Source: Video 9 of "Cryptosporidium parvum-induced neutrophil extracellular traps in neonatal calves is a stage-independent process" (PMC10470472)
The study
The authors isolate neutrophils (PMN) from the blood of healthy calves aged 2 to 6 weeks, expose them to the intestinal parasite Cryptosporidium parvum, and examine how the cells respond.

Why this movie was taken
It belongs to a group (Supplementary Videos 5-9) of live 3D holotomographic recordings cited for neonatal PMN confronted with C. parvum. In this experiment, oocysts were added to settled PMN kept at 37°C and 5% CO2. The file has no caption of its own and the first and last frames carry no treatment label, so it is unsure whether this clip shows parasite-exposed cells or an unexposed control, and whether any oocyst is in view. Single panel, apparently the overlay of two channels as a maximum-intensity projection: grey is refractive index (label-free); red is DRAQ5, a DNA dye marking the nuclei. One image every 15 s for 120 min; the printed clock, 00:00 to 02:00, fits hours:minutes. Scale bar 5 µm.

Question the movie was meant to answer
How do the shape, position, interior and nuclear DNA of neonatal PMN behave over two hours, if they change at all?

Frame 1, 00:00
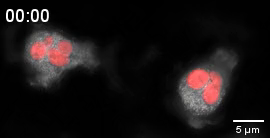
These two calf neutrophils are short-lived killers that crawl by pushing out actin-rich protrusions, engulf microbes, and carry granules of proteases, peroxidase and antimicrobial peptides. Their DNA is packed into condensed lobes joined by thin strands, a shape thought to help the cell squeeze through tissue. In other work, stimulated neutrophils can also decondense this chromatin and release it as extracellular traps (NETs); the recording can test whether these cells crawl, stay put, round up, die or take that route.

At the start both cells look intact and polarized. DRAQ5, which enters living cells and so does not by itself indicate death, marks four compact lobes in one neutrophil and three in the other, all sharply bounded, with no DNA spread through the cytoplasm or outside. The speckled, high-refractive-index cell bodies are probably packed with granules. Fainter, smoother extensions reach out from each cell, two from the four-lobed cell and one at each end of the three-lobed cell; these are probably thin, granule-poor pseudopods or trailing tails, and a single frame cannot say which end leads. A still fainter strand already runs beyond the four-lobed cell's neighbour-facing extension, perhaps a thin process or a retraction fibre left by earlier movement. The cells are not touching, and I see no round body beside them that could be an oocyst, so exposure to the parasite remains unproven here.

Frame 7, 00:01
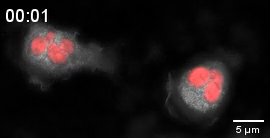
Both neutrophils are actively reshaping their edges without yet moving their bodies: membrane sheets come and go within tens of seconds while the granule-filled centre and nucleus stay nearly in place. Turnover this fast fits actin assembling beneath the membrane and being dismantled again, so these cells are alive and probably probing the surface.

In the four-lobed cell, the extension facing its neighbour lengthens unsteadily, by roughly 2-3 µm, and becomes thinner and smoother. On its underside, the original protrusion withdraws and small ruffles form at shifting sites. The three-lobed cell largely loses its upper extension and spreads a faint, thin-rimmed sheet on the opposite side, beginning as a small ruffle. That makes a stable trailing tail less likely there, and neither cell has committed to one direction.

The granules stay out of the thin sheets, as expected where dense actin excludes organelles. The DRAQ5-marked lobes shift only slightly and remain compact, so there is no sign of NET formation, and still no clear oocyst to explain the activity.

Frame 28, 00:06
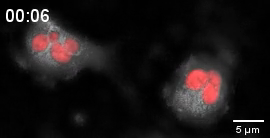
Both neutrophils keep probing without crawling, but their granule-filled cytoplasm now begins to follow the edges. In the three-lobed cell, the ruffled rim facing its neighbour folds repeatedly until about 00:04, then the gap behind it fills with granular cytoplasm. The actin-dense margin there has probably loosened, letting organelles flow in. The nucleus shifts less than half a micrometre the same way, so this is spreading more than travel.

The four-lobed cell's broad extension narrows, while the very faint strand beyond its tip remains. The strand was already present in the first minute, before this ruffling, so I cannot call it new outgrowth; it may be a long-lived thin process or a retraction fibre from earlier movement. I see no clear contact with the neighbour. Ruffles also arise on the cell's opposite side, so polarity remains unsettled.

A particle about 1.5 µm across drifts in beneath the cells and comes to rest by about 00:06, touching neither; it is small for an intact oocyst and may be debris. The DRAQ5-marked lobes separate slightly in the four-lobed cell but stay compact, probably rearranged by cytoplasmic forces rather than decondensing.

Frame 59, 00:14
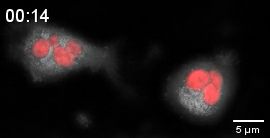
The two neutrophils now diverge: the three-lobed cell sorts its interior, while the four-lobed cell stays polarized toward it. In the three-lobed cell, the last ruffle facing its neighbour folds away by about 00:10. Its granules draw back from the edges into a dense cluster cupped by the nucleus, leaving a smooth, granule-poor rim. The earlier flow of granules toward the neighbour was therefore temporary. Microtubule motors may be gathering granules near the centrosome, or cortical actin may be excluding them. A small, changing tuft persists at the far pole, so edge activity has narrowed rather than stopped.

The four-lobed cell's neighbour-facing extension fans out at its tip and keeps its faint process, while ruffling on its underside gives way to a straighter margin. Its nucleus shifts under 1 µm, so I would not call this crawling. The DRAQ5-marked lobes stay compact in both cells.

The small settled particle beneath the cells stays where it landed, and neither neutrophil engages it.

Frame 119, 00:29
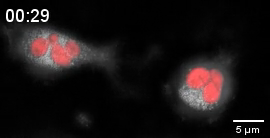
The four-lobed neutrophil now sorts its interior as its neighbour did, so the divergence I described at 00:14 was more a difference in timing. Its underside tuft withdraws by about 00:19, and its granules then draw back roughly 1 µm toward the nucleus, mostly by 00:24. They leave a smooth rim, so the organelles retreat further than the cell edge does. Higher refractive index among the lobes suggests denser packing, through inward transport along microtubules or exclusion by cortical actin; the movie cannot separate these.

The cell keeps its neighbour-facing extension, where a few granules remain, while a faint, ruffled sheet develops at its opposite end. It is therefore still being pulled or probing both ways, without crawling. In the three-lobed cell the granule cluster tightens further, and small, faint protrusions appear toward the neighbour and along its underside, so its edge is active at several sites again.

The DRAQ5-marked lobes stay separate and sharply bounded, giving no sign of NET release or of the nuclear collapse typical of apoptosis.

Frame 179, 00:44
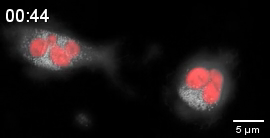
Both neutrophils have settled into a quiet, spread state: their edges flatten while the granules and nucleus hold their places. The three-lobed cell gradually widens its smooth, granule-free rim, mainly along its underside and upper side, and keeps fine spikes at the far upper edge, probably filopodia or retraction fibres. Since the granule cluster does not follow, spreading and organelle transport are uncoupled here. In the four-lobed cell, the few granules left in the neighbour-facing extension thin into separate specks, continuing the clearing; this extension and the opposite sheet both persist, so it still does not crawl.

A body about 1.5-2 µm across appears beside the three-lobed cell at 00:39, looks elongated, then round at 00:42, and is gone by 00:44. It is small for an intact oocyst; it may be a tumbling platelet or debris. The neutrophil sends nothing visible toward it.

The nuclear lobes stay compact, with no sign of NET release.

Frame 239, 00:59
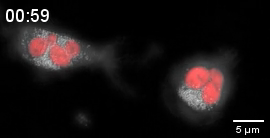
Both neutrophils stay anchored and quiet, with modest remodelling confined to their thin margins. In the four-lobed cell, the edge of the sheet opposite the neighbour holds its place while granules clear from the sheet's base, leaving a sparse arc, and the underside veil fades. The extension facing the neighbour keeps its fan, and the faint process running off it becomes more continuous. It may be held by adhesion, since it has lasted far longer than the early ruffles. A few granules remain at the base of this extension, so the clearing I described at 00:44 has stalled there rather than finished.

The three-lobed cell keeps a smooth rim around its packed granules, with its underside edge becoming rounder and only the far upper tuft still ragged. Granules that stay sorted while the edges change suggest a maintained internal organisation.

The DRAQ5-marked lobes remain separate and sharply bounded, so after an hour neither NET release nor death is visible. Their projected outline has nevertheless grown slowly by about 15% since the start in both cells. Flattening of the nuclei, dye uptake or slight loosening of chromatin could each do this, and a projection cannot separate them.

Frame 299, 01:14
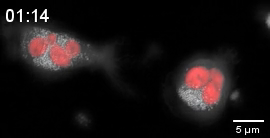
Both neutrophils hold their ground: granules and nuclei stay almost fixed while activity is confined to the thin rim. In the three-lobed cell, a smooth, granule-free arc of cytoplasm above the nucleus becomes more sharply bounded, and the underside rim toward the neighbour may thicken briefly between about 01:04 and 01:09. The granule cluster follows neither change. The four-lobed cell keeps its fan, its faint process and its sparse granule arc, consistent with lasting adhesion.

A particle about 1.3 µm across appears near the three-lobed cell by 01:11 and wanders in steps of up to about 3 µm until it lies at the cell's margin at 01:14. It is small for an intact oocyst and may be a platelet or debris. The neutrophil extends nothing visible toward it, and this projection cannot prove contact, so its approach probably reflects drift rather than capture. A larger, higher-index body also reaches the edge of view at 01:14; too little of it shows to identify it.

The DRAQ5-marked lobes remain separate and sharply bounded, with no sign of NET release.

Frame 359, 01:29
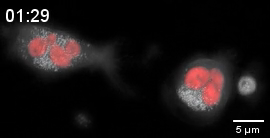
The four-lobed neutrophil loses granule texture while its clear rim fills in, and round bodies that are probably oocysts now drift past both cells. Since 01:14 its bright granule specks have dropped by about a fifth, while the smooth sheet opposite the neighbour and the upper margin gain refractive index, mostly from about 01:24. The footprint hardly grows, so spreading does not account for this. Granules may be secreted, swell or disperse their contents, or granule-free cytoplasm may thicken the rim; the movie does not say which. The three-lobed cell keeps its granules clustered, and its far upper tuft softens.

One round, textured body just under 3 µm across is fully in view from about 01:17 and crosses above the three-lobed cell between 01:20 and 01:24; a second joins it by 01:26. At 01:29 one lies about 1 µm from the rim. They resemble one another, carry a low-index pocket and take no DRAQ5, as a walled parasite could. A wider view of this same culture (Supplementary Video 8) shows up to about six such bodies adrift at once, which favours added oocysts over stray debris, although they look smaller than the usual 5 µm. Neither cell visibly reaches for them.

The nuclear lobes stay separate and sharply bounded, with no NET release.

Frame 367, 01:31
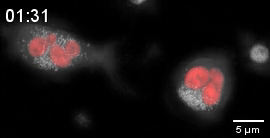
The neutrophils stay anchored while a free-floating body, probably an oocyst, moves away from the three-lobed cell without provoking a reach. It starts about 1 µm from the rim and ends several micrometres farther off, with one step partly back on the way. That wandering path is about what thermal motion or slight fluid flow would give a particle this size in fluid, so nothing suggests that the cell pulls or holds it. The body tumbles: a low-refractive-index spot inside it changes position and its outline briefly flattens. Such internal structure makes plain debris less likely, but a just under 3 µm body could still be another small cell. A second body enters at the edge of view.

The three-lobed cell's far upper tuft fades a little more, so its edge is quietening even with a target-sized body nearby. Its granule cluster, the four-lobed cell's fan and faint process, and the compact DRAQ5-marked lobes in both cells are essentially unchanged.

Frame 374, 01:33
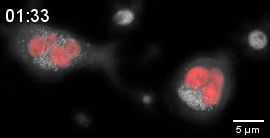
The neutrophils stay anchored as a small particle drifts past the end of the four-lobed cell's faint process. The particle, about 1.4 µm across, appears between the two cells at about 01:32 and moves roughly 2 µm per step, then only about 0.5 µm in the last step, near where the process ends. One slow step is no evidence that the cell holds it, and the projection may overlay objects at different heights. The process seems traceable a little further, almost to the particle, though the particle's own halo could give that impression. The particle is too small for an intact oocyst and could be a platelet or debris.

The two bodies of just under 3 µm keep tumbling and wandering, one drifting in above the four-lobed cell. Their similar size and low-index interior spots suggest one kind of particle, probably the added oocysts, and neither neutrophil clearly reaches for them. Granules stay sorted, and the DRAQ5-marked lobes remain compact, with no NET release.

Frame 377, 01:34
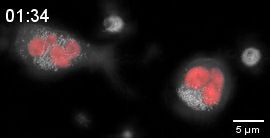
The small particle leaves the end of the four-lobed cell's faint process at once, moving about 4 µm in one step and over 6 µm in all, so the cell did not hold it. Its brief slowing was probably chance or passing overlap. The process stays behind as a faint strand, neither following nor springing back, as expected if it is attached to the substrate or cell body rather than to the particle.

The two roughly 3 µm bodies still tumble, and one turns a deep low-index pocket into view. All three bodies shift in broadly the same direction, so slight fluid flow probably adds to thermal motion. One comes within about 2 µm of the three-lobed cell's rim, yet the cell raises no clear pseudopod toward it; flow can explain the approach without any pull.

Granules, fan and compact DRAQ5-marked lobes are essentially unchanged.

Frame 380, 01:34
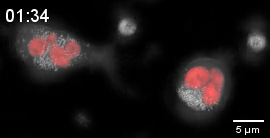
The neutrophils stay still while the two roughly 3 µm bodies wander independently beside them, so slight flow explains less of this motion than I suggested at 01:34. The bodies start in different directions, and the one nearer the three-lobed cell zigzags away, then back sideways, then away again. Its steps of about 1-1.5 µm are well within what diffusion could give an unattached particle this size, especially one slowed near a surface. It ends about 2 µm farther from the cell, whereas a tethered body would return or stay close.

The other body passes about 1-2 µm from the four-lobed cell's fan without slowing for long or visibly bending it. A very faint veil may be clearer at the three-lobed cell's far upper rim, toward the departing body, but that site carried the old tuft, so I would not call it a reach.

Granules and the compact DRAQ5-marked lobes are unchanged, with no sign of uptake or NET release.

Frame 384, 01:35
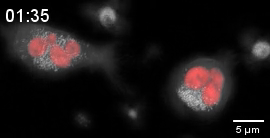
The neutrophils stay anchored and still show no visible pursuit, although loose particles pass both of them within tens of seconds. The roughly 3 µm body near the four-lobed cell's fan drifts away from it and along that cell's upper side, in steps of about 0.8-2.3 µm. The fan neither follows nor bends, which argues against a tether. As the body turns, its low-index pocket opens into a crescent, which suggests a cup-like or vacuole-like region but does not identify it. Its twin comes back toward the three-lobed cell's upper tuft, then leaves again, with no clear change in that rim.

A particle about 1.4 µm across, perhaps the one seen at 01:33, travels about 3 µm to near the faint process and then slows, but stays about 2 µm or more beyond its visible end. Repeated slowing here could reflect chance or local flow.

The haze beyond the four-lobed cell's far sheet broadens only at the end, so I would not yet call it spreading. Granules and DRAQ5-marked lobes are unchanged.

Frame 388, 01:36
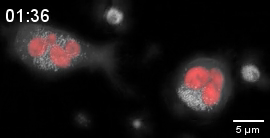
The neutrophils stay anchored and unresponsive even as one roughly 3 µm body turns back toward the three-lobed cell. It drifts alongside, then moves about 2 µm inward and travels down the cell's flank, reaching about 1.5-2 µm from the rim. The steps lengthen from under 1 µm to about 2 µm, still within free diffusion, and no pseudopod, rim thickening or granule shift meets it. Its approach is therefore better explained by chance than by pull. The faint veil at the upper rim only flickers, so it is not a reach.

The body's twin wanders partly out of view and back, still turning its low-index pocket, while the 1 µm particle jitters in steps of about 1-1.7 µm without settling by the faint process. That favours chance for its earlier slowing.

The haze beyond the four-lobed cell's far sheet fades again, confirming it was not spreading. The compact, DRAQ5-marked lobes and sorted granules are unchanged, with no sign of uptake or NET release.

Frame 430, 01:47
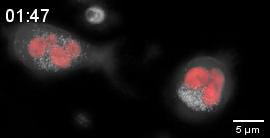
The neutrophils stay anchored and unengaged, even as a roughly 3 µm body skirts the three-lobed cell from its flank to beneath it. The body comes to about half a micrometre from the rim at 01:40, then moves beneath the cell to the edge of view and is glimpsed there again near 01:45. Its displacements of about 5-6 µm over nearly two minutes are within free diffusion, and no pseudopod or granule shift meets it, so even near-contact draws no visible uptake.

In the three-lobed cell, the smooth, granule-free dome above the nucleus becomes taller by about 0.3 µm, on the side away from the body. Fine spikes at the old upper tuft become clearer from about 01:42; they are probably filopodia or retraction fibres, and their timing and place argue against a reach. The four-lobed cell's fan and faint process persist, while the sheet opposite the neighbour advances by roughly half a micrometre and becomes better defined as granule specks keep fading. A slow lamella or a low bleb could each give such smooth, clear margins. A similar body returns above this cell and again shows a low-index pocket, without being captured.

The DRAQ5-marked lobes remain separate and sharply bounded: no uptake, NET release or overt death is visible.

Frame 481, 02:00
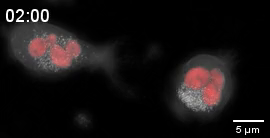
Both neutrophils end the two hours anchored and unengaged, although the roughly 3 µm bodies, probably oocysts, make some of their closest passes here. One lingers about 0.5-1 µm from the four-lobed cell's upper margin around 01:49, moves off about 4 µm by 01:51, and one returns to within about half a micrometre at 01:55. No phagocytic cup or rim thickening meets either, so proximity alone does not trigger visible uptake.

The slow interior changes continue. The four-lobed cell's granule specks fade by about another quarter, while its clear sheet stays sharply bounded and creeps slightly outward. In the three-lobed cell the smooth dome above the nucleus rises a little further, although its granules stay clustered. Such clear, rounded margins could be spreading cytoplasm or mild swelling, so I would not call the cells wholly unchanged or certainly healthy. The four-lobed cell keeps its fan, and its faint process is less continuous toward the tip.

The cleft between two adjoining lobes of the three-lobed cell looks clearer, probably a small shift or tilt. DRAQ5 signal has faded by about a third since its level near 00:45, gradually and in both cells, as bleaching would do. The lobes remain sharply bounded: no NET release or overt death. Without an unexposed control, this calm cannot be read as an effect of *C. parvum*.

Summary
Neutrophils move and search by assembling and dismantling actin at their edges. Their granules store microbicidal proteins, and their condensed, lobed DNA can be released as NETs. Here, two polarized cells ruffled vigorously at 00:00-00:06, extending and withdrawing sheets within tens of seconds, but neither crawled. They then sorted their interiors: granules withdrew from the edge into a cluster beside the nucleus in the three-lobed cell by 00:14, and toward the lobes in the four-lobed cell by 00:24. Both left a smooth rim, consistent with inward transport or exclusion by cortical actin.

From about 00:44 both were anchored and quiet, with slow changes. The four-lobed cell lost more than half of its bright granule specks between 01:00 and 02:00 while its clear far sheet gained index and edged outward; the three-lobed cell kept its cluster but raised a smooth, clear dome above the nucleus. Bodies just under 3 µm across, probably oocysts, wandered past from 01:14, coming within about half a micrometre of each cell (01:40 and 01:55) without visible pursuit or uptake. The DRAQ5-marked lobes stayed separate and sharply bounded, though their outline slowly enlarged by about a fifth.

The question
The movie answers the descriptive question clearly for these two cells. Shape changed from ruffled (00:00) to smooth and spread (00:29 onward). Position barely changed: nuclei shifted by about a micrometre or so, with no crawling. Inside, granules separated from a clear rim, then faded in one cell and stayed clustered in the other (00:59 versus 02:00). Nuclear DNA kept four and three sharply bounded lobes; the projected area grew by about 15% in the first hour and about 20% by 01:30, then held. The DRAQ5 fading after about 00:45 is probably bleaching. I saw no NET release or overt death.

It probably shows exposed cells: a wider view of the same culture (Supplementary Video 8) holds up to about six similar free bodies at once. That identity lacks a marker, and without an unexposed control two cells cannot show what *C. parvum* causes. Earlier work on bovine neutrophils exposed to *C. parvum* reported nuclear alterations, increased cytoplasmic size and protrusions toward the parasite [PMC8945010]; no such reach is visible here.

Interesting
First, granule loss in one cell went with a filling, sharper rim and almost no gain in footprint, so flattening is a weak explanation. Secretion, granule swelling or early deterioration are alternatives. Cell volume and dry mass from refractive index, alongside surface CD63, released elastase and a viability dye, could separate these.

Second, the nuclear outline grew in both cells, and in the two other whole neutrophils of the wider view. The growth is well supported; its cause is not. Three-dimensional nuclear volume would distinguish flattening from chromatin loosening, and unexposed cells or less frequent imaging would test for parasite and light effects.

Third, the four-lobed cell's faint process was present from the first frame to 02:00, while other protrusions vanished. Lasting adhesion is a guess; labelling actin and integrins would test it. An oocyst-wall marker would settle the bodies' identity, and opsonized beads would test whether these cells can still engulf targets.

